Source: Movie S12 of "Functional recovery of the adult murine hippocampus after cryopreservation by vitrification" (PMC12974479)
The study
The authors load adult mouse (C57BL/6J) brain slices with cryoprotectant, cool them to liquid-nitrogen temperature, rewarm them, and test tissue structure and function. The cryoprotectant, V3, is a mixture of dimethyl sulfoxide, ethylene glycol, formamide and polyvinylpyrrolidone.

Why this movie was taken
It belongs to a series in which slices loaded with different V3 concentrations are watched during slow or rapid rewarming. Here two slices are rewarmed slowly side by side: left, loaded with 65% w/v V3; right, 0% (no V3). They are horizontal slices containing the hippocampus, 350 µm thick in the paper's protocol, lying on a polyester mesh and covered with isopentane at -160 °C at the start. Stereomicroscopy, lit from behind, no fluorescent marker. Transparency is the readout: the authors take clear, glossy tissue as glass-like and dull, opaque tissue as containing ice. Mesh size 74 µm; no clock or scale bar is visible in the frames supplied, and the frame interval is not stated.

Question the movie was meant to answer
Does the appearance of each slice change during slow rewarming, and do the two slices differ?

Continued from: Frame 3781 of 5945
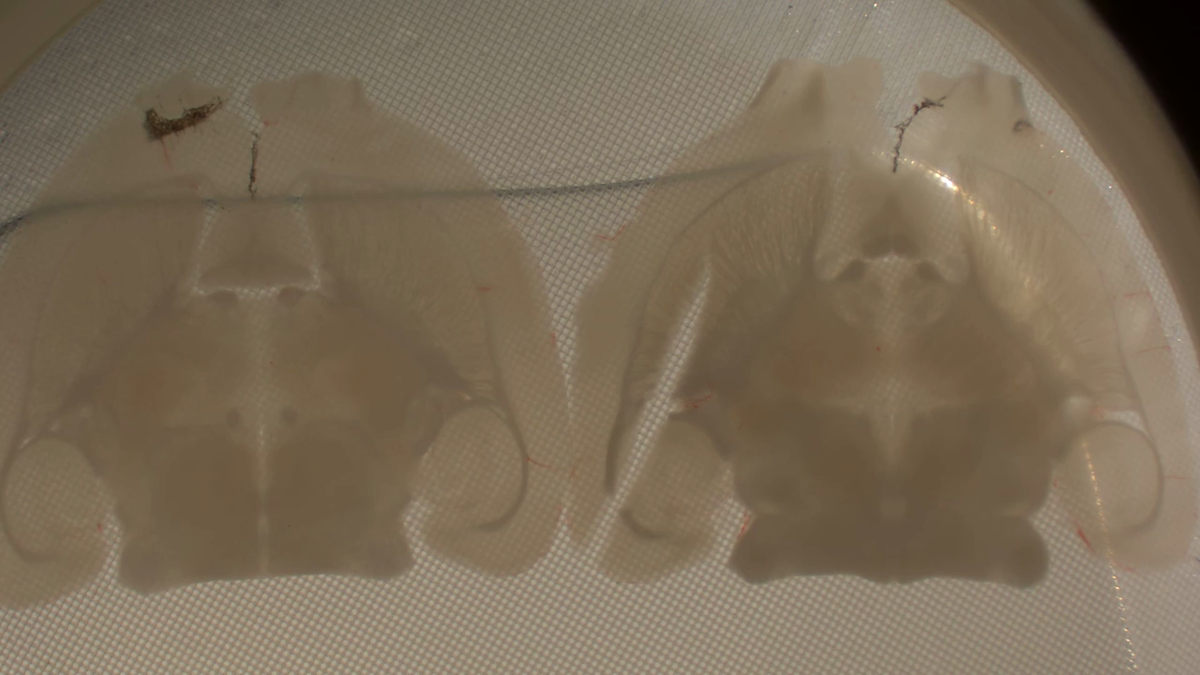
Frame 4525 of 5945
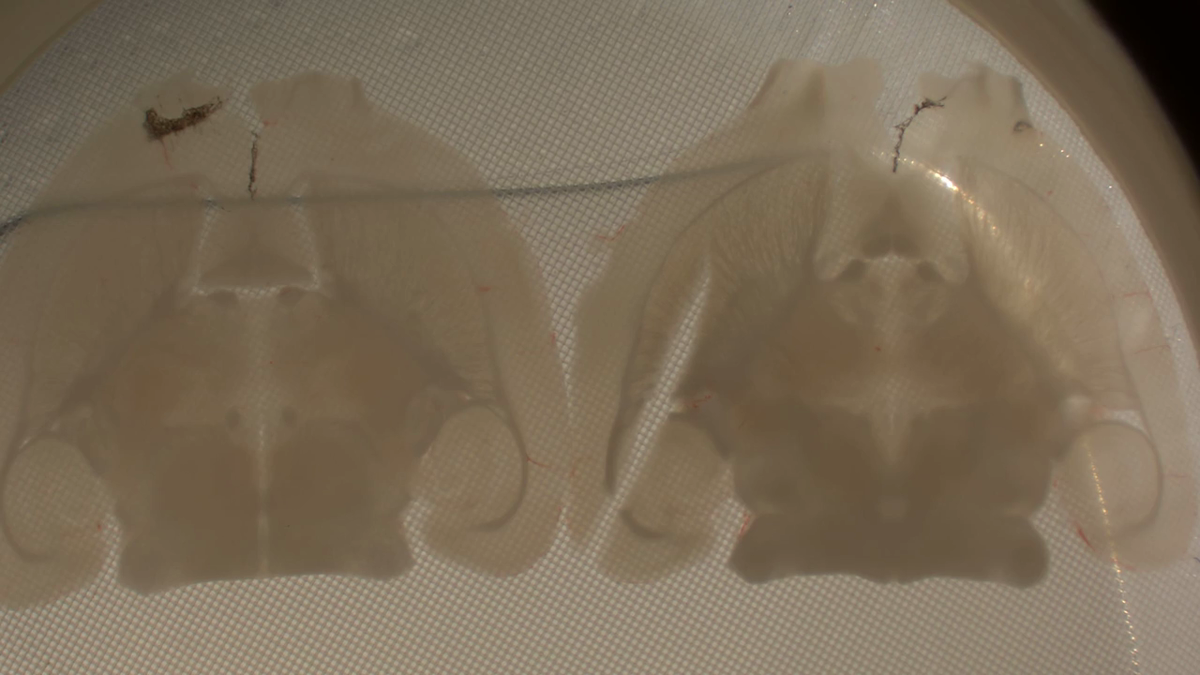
Neither slice goes through a visible phase change. In the 65% slice, no opaque patch nucleates in the thalamus or midbrain, and its hippocampal regions still pass mesh detail, so any crystals remain too few or too small to scatter much light. Its brightness is level, as is that of the bare mesh. In a companion slice with 55% V3, crystallisation on rewarming darkens the cortex by more than a quarter; nothing of that size happens here. If the glass has softened, V3 is probably keeping its water from building visible ice.

In the 0% slice, the thalamus and midbrain stay dense, the striatal bundles hold their contrast and the split is nearly steady. Ice that is stable until near 0 °C could look this way, but so could thawed tissue whose myelin and other structures scatter light without V3's index matching. The second reading is better supported, because the 45% slice, reported as fully crystallised on cooling, keeps an equally dense thalamus and midbrain after its haze has gone.

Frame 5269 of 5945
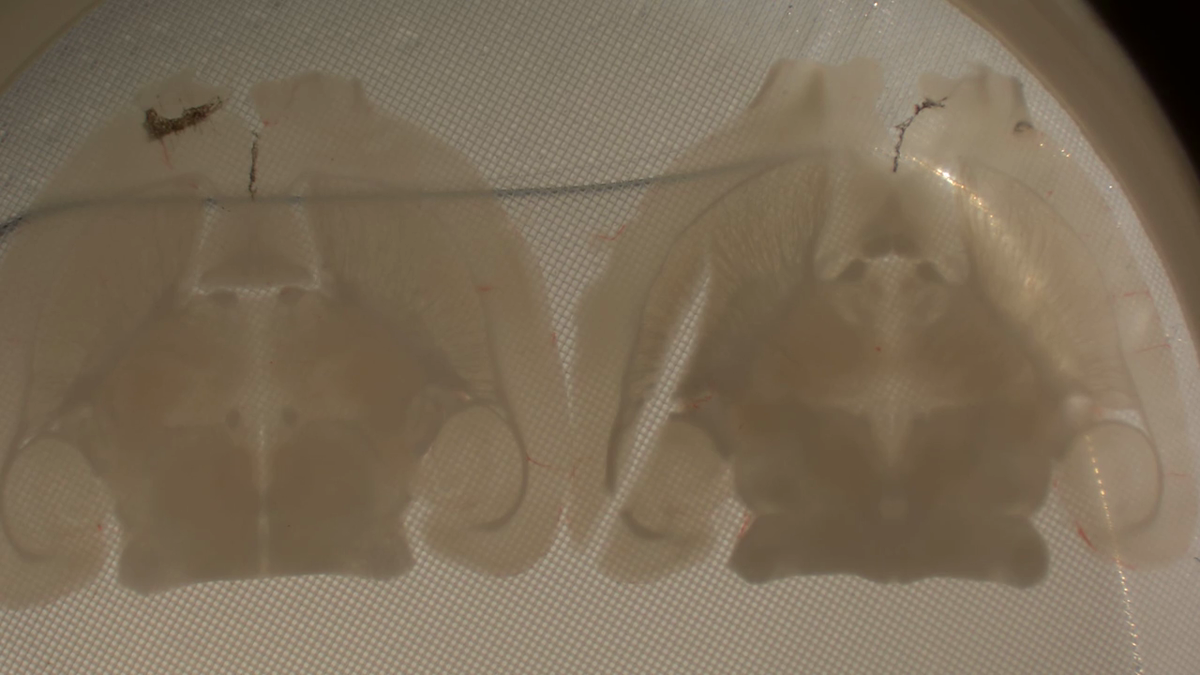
Neither slice visibly changes over this interval. In the 65% slice, the striatal bundles and the contrast between thalamus and midbrain stay level within the small fluctuation between frames. No cloudy patch or front appears, and the hippocampal regions still pass mesh detail, so there is no visible sign of crystallisation. The steady white-matter contrast also gives no sign that the refractive-index match between myelin and the V3 solution is changing.

In the 0% slice, the dense midbrain neither clears nor whitens further, and the split hardly widens. The small shifts in glints along the striatum lie within the glancing light and say nothing about ice. The plateau, coming after an early loss of haze, fits tissue that has already thawed and now scatters mainly from myelin and other structures. Without a temperature, persistent coarse ice cannot be ruled out.

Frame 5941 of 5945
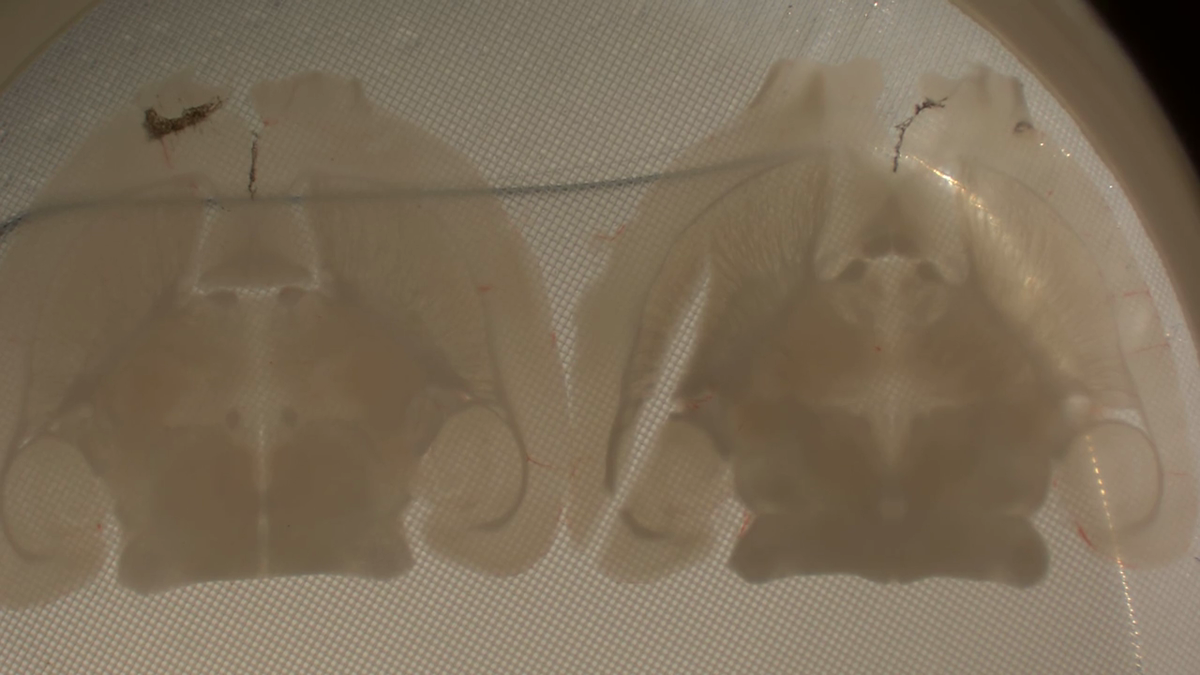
Neither slice visibly changes phase before the film ends. In the 65% slice, no opaque patch or front appears and the hippocampal regions still pass mesh detail, so no visible ice grew over the whole filmed warming. V3 at this concentration probably kept water from building large crystals, either as a glass or as a viscous liquid once the glass softened; the film cannot show when that softening occurred, or exclude very fine crystals.

In the 0% slice, midbrain and thalamus stay dense and the striatal bundles hold their contrast. Melting need not appear as a sudden step: this slice lost haze gradually early on and then levelled off, as a companion slice with 45% V3, reported as fully crystallised on cooling, also does. Probably most of its haze-forming ice had melted well before this frame, and the remaining opacity is intrinsic scattering by myelin-rich tissue. The split ends about three mesh spacings wide, several times its starting width.

The slices therefore differ in history as well as in final density: the 0% slice cleared and its split opened, while the 65% slice stayed almost constant.

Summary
Water in brain tissue normally freezes on cooling, and ice scatters light. At high concentration, V3 can let it solidify as a glass, which may crystallise on slow rewarming once it softens. At frame 1 the 65% slice was pale and even, while the 0% slice was hazy, with veiled striatal bundles and a pale, blurred external capsule. From the first few hundred frames the 0% slice lost haze gradually. By frame 1633 its thalamus, midbrain, striatum and cortex passed about 5-6% more light, the capsule had become a dark line, and the bundles were distinct. The last hazy patch, in lateral cortex, faded by about 3037, and little changed afterwards. The split beside its hippocampus widened throughout, from well under one mesh spacing to about three.

The gain was confined to the 0% slice: bare mesh and the 65% slice stayed within about 1-2%, so clearing isopentane does not explain it. A companion slice with 45% V3, reported as fully crystallised on cooling, goes through the same sequence and then levels off. Ice melting, mostly before 1633, is therefore the likeliest reading; coarsening remains possible. The 65% slice never developed an opaque patch, and its striatal and thalamus-midbrain contrast stayed level. Disturbances near 1645 and between 2221 and 2311 complicate small comparisons.

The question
The movie largely answers this. The 0% slice's appearance changes, losing haze mainly between frames 1 and 1633 and then levelling off, and its split opens. The 65% slice hardly changes. It does not darken as the companion 55% slice does when it crystallises on rewarming, where the cortex loses more than a quarter of its light, or become mottled like the 59% slice. This is consistent with V3 at 65% preventing visible ice during slow rewarming, but very fine crystals could be missed. With no temperature record, the film cannot prove that the early clearing was melting, or show when any glass softened.

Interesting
First, the 0% slice's thalamus and midbrain stay dense after its cortex and striatum clear, although they brighten too. The 45% slice keeps the same dense regions after its haze goes, so myelin scattering in thawed tissue is more likely than residual ice. I am moderately sure. Polarised light or cryo-Raman imaging with a thermocouple could test it, with a never-frozen slice as control.

Second, the 65% slice's midbrain is about a tenth narrower than the 0% slice's from the first frame to the last, and bright gaps persist beside its septum. V3 may have drawn water out and shrunk the tissue before filming, but a different animal or cutting level could do the same. My confidence is low. Measuring each slice before and after loading would test it.

Third, the split in the 0% slice opens while the tissue clears and keeps creeping wider after the clearing slows. The midbrain keeps its width, so shrinkage of the whole slice is unlikely; softened tissue relaxing around a crack or cut is my best guess. The widening is clear, but the split's origin is not: it could be a freezing crack or a handling tear. Filming cooling as well as warming, then staining for severed axons, would help.

